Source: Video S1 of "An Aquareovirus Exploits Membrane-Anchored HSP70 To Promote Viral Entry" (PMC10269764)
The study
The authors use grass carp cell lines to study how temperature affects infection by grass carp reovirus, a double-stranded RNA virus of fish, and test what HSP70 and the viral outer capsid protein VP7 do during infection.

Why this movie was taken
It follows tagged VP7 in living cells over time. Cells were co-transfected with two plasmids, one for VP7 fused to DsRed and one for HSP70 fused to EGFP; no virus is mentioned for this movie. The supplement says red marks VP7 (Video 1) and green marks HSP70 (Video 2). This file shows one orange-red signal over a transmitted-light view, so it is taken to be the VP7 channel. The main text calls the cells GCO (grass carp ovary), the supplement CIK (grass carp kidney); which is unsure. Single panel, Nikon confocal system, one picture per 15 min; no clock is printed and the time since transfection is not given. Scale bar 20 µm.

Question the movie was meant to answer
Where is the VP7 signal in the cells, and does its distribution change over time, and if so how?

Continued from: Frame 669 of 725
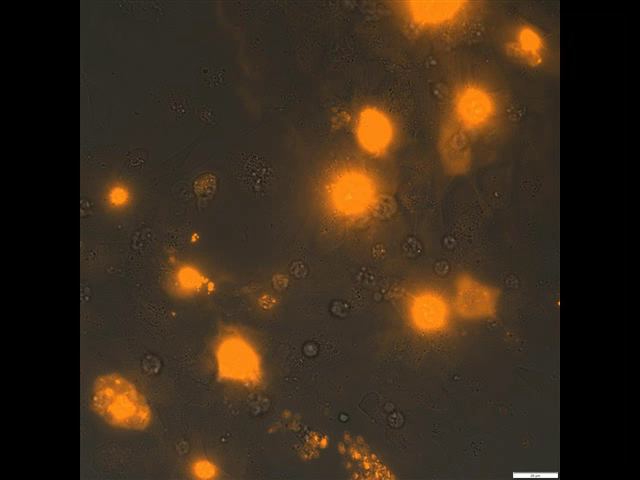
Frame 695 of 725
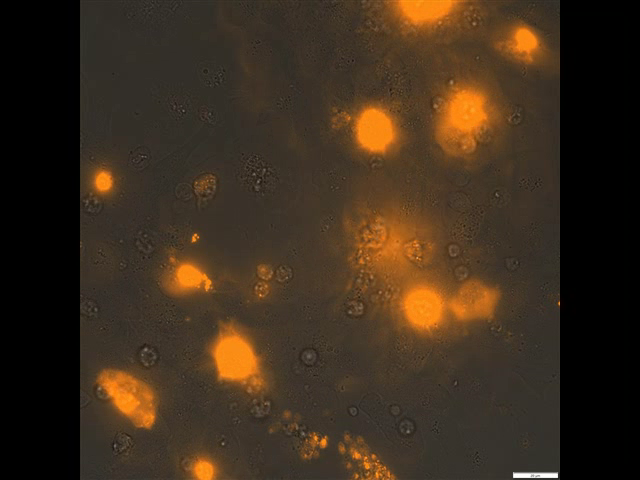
VP7 in the far-left cell continues to consolidate: the small rounded bodies along its margin become indistinct as the cell narrows, leaving one elongated mass within a dimmer, smoother pool. The bodies probably joined the mass, although some could have dissolved or been hidden by the change in shape. The pool is still not exhausted, so conversion here is slower than in the earlier cells.

The central deposit drifts up to touch the upper-central mass, then within a few frames fades to a broad, dim glow about 27 µm away, beside sharp granular bodies. It recovered from similar dimming before, and its cell had lost HSP70-EGFP long beforehand, so lifting out of focus is likelier than a new lysis or VP7 loss, although this frame alone cannot exclude break-up of the deposit.

In the upper pair, the dim flank rounds up around a clear inner circle and again overlaps the bright mass, still without forming bright bodies. The small VP7 deposit at left moves about 9 µm intact. The angular cell also remains uncondensed.

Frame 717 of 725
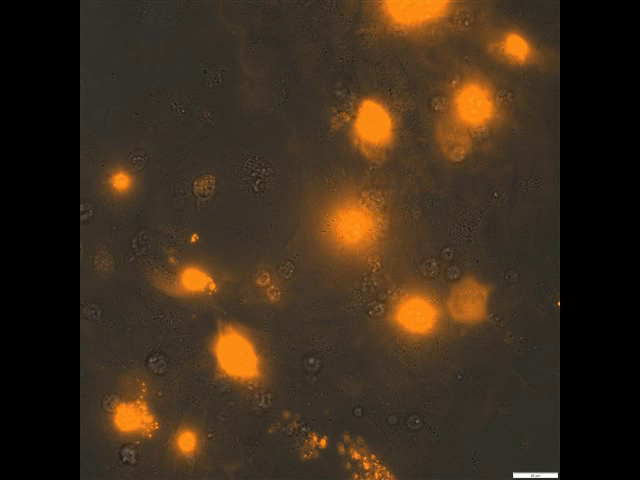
VP7 in the far-left cell has now used up most of its dispersed pool, so even this slow case approaches the condensed state. The cell first draws into a broader, mottled shape with the pool still visible. Then, late and quickly, its outline becomes ragged, many roughly 1 µm bodies appear around it, and one mass about 12 µm across remains with scattered satellites. Renewed nucleation from the remaining VP7 during contraction would explain this. The trail of bodies outside the mass could instead be retracting processes or early fragmentation, but HSP70-EGFP still fills this cell in the companion recording, so its membrane is probably intact.

The central deposit brightens again, so its last dimming was not lasting VP7 loss. It drifts upward, then swings late about 19 µm to the other side of its granular companion, still blurred, as expected for a loosely tethered, rounded remnant.

A small VP7 deposit at the lower edge moves about 14 µm early and stays intact. The angular cell changes outline yet remains without bright bodies.

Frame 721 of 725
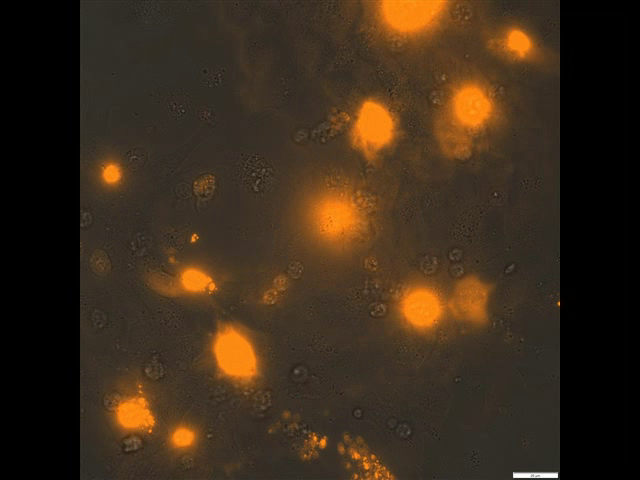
VP7 in the far-left cell moves from renewed nucleation back to consolidation: the spray of small bodies around its main mass thins to a few along one side and a short trail above, and the mass becomes broader and more compact. The satellites were probably drawn in as the cell contracted, which weakens my suggestion of early fragmentation, although some could have detached or left focus.

Elsewhere VP7 stays condensed while its cells shift. The central cell moves about 9 µm, still blurred, with its granular companion beside it, as expected of a loosely tethered pair carried together. The lower-right cell rounds up and the small VP7-filled cell at left moves about 5 µm, both with deposits intact. The dim flank of the upper pair loses its clear circle and becomes irregular, and the angular cell draws in one side; neither forms bright bodies, so a few cells still hold mainly dispersed VP7 near the end. The lower-chain bodies stay in place, consistent with stable remnants.

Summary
Cells expressing VP7-DsRed first hold the protein as a smooth, dispersed pool, then convert it into compact bodies, with no virus mentioned as present. Each picture is held for about five file frames, so the 725 frames contain about 145 pictures, or roughly 36 h at 15 min each. In the first cell, VP7 is smooth at frame 1, grainy by 9, split into about a dozen bodies by 15 (under an hour) and mostly one mass by about 61 (roughly 3 h). Other cells repeat this asynchronously: a clear wave runs through frames 195–351, the oval upper cell converts at 467–535, and the far-left cell at 609–721. Loss of haze as bodies grow suggests that they draw on the dispersed pool, while synthesis and DsRed maturation probably keep feeding it. Bodies often consolidate, but some apparent mergers were packing or contact. The companion HSP70 recording shows the same field: HSP70-EGFP gathers in many of the same bodies, then disappears from several rounded carrier cells while their VP7 persists. Much of the late movement is therefore probably drift of dead or dying carriers.

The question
VP7 changes from a diffuse distribution to bright bodies, then usually to one or a few large masses per cell. The movie answers this change clearly: frames 1–15 show the onset, 265 shows several stages side by side, and 609–721 show a late repeat. It is not universal, since the angular cell beside the lower-right deposit is still diffuse at 721. Location is answered only partly. Bodies around a dark interior at frame 323 suggest cytoplasm, but no nuclear, membrane or organelle marker confirms this, and saturation hides internal boundaries. In other work VP7 was not retained in NS80 viral inclusions (PMC4418822), so these bodies should not be equated with viral factories. HSP70 overlap does not show what HSP70 does, and VP7 behaviour cannot be separated from DsRed-driven clustering.

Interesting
1. Comparably bright neighbours condense at different times (323–351), and shape change alone is insufficient. At 323 the left-cluster neighbour still holding VP7 diffuse also holds strong, diffuse HSP70-EGFP, and so did the dim cell at frame 15; but the uncondensed angular cell has little. Chaperone level could delay onset without being the only control. Asynchrony is certain, its cause a guess. Test: monomeric-tag VP7, a DsRed-only control, calibrated expression and HSP70 inhibition or knockdown.

2. HSP70-EGFP foci coincide with VP7 bodies (clearest at 141 and 323–351), and in the first cell HSP70-EGFP is still mostly diffuse at 15 but in strong foci by 43. HSP70 may join bodies after they form. Overlap is fairly sure, order less so, because EGFP was dim early on. Apparent reversal in the cell touching the upper mass is not secure: its marginal points fade near 351 but are clear again at 397. Test: z-stacks in both channels and photobleaching of early and late bodies.

3. VP7 deposits outlast HSP70-EGFP, which vanishes from the first cell (by 195), upper mass (by 417), lower-edge cell (by 429), lower-right cell (451) and central cell (by 503). Other cells keep it to the end, so bleaching alone is unlikely; membrane failure around poorly soluble VP7 fits best. Persistence is fairly sure, the cause less so. Test: a viability dye, membrane dyes and correlative electron microscopy. Because unlabelled cells also died, untransfected and DsRed-only controls should test whether VP7 is toxic.

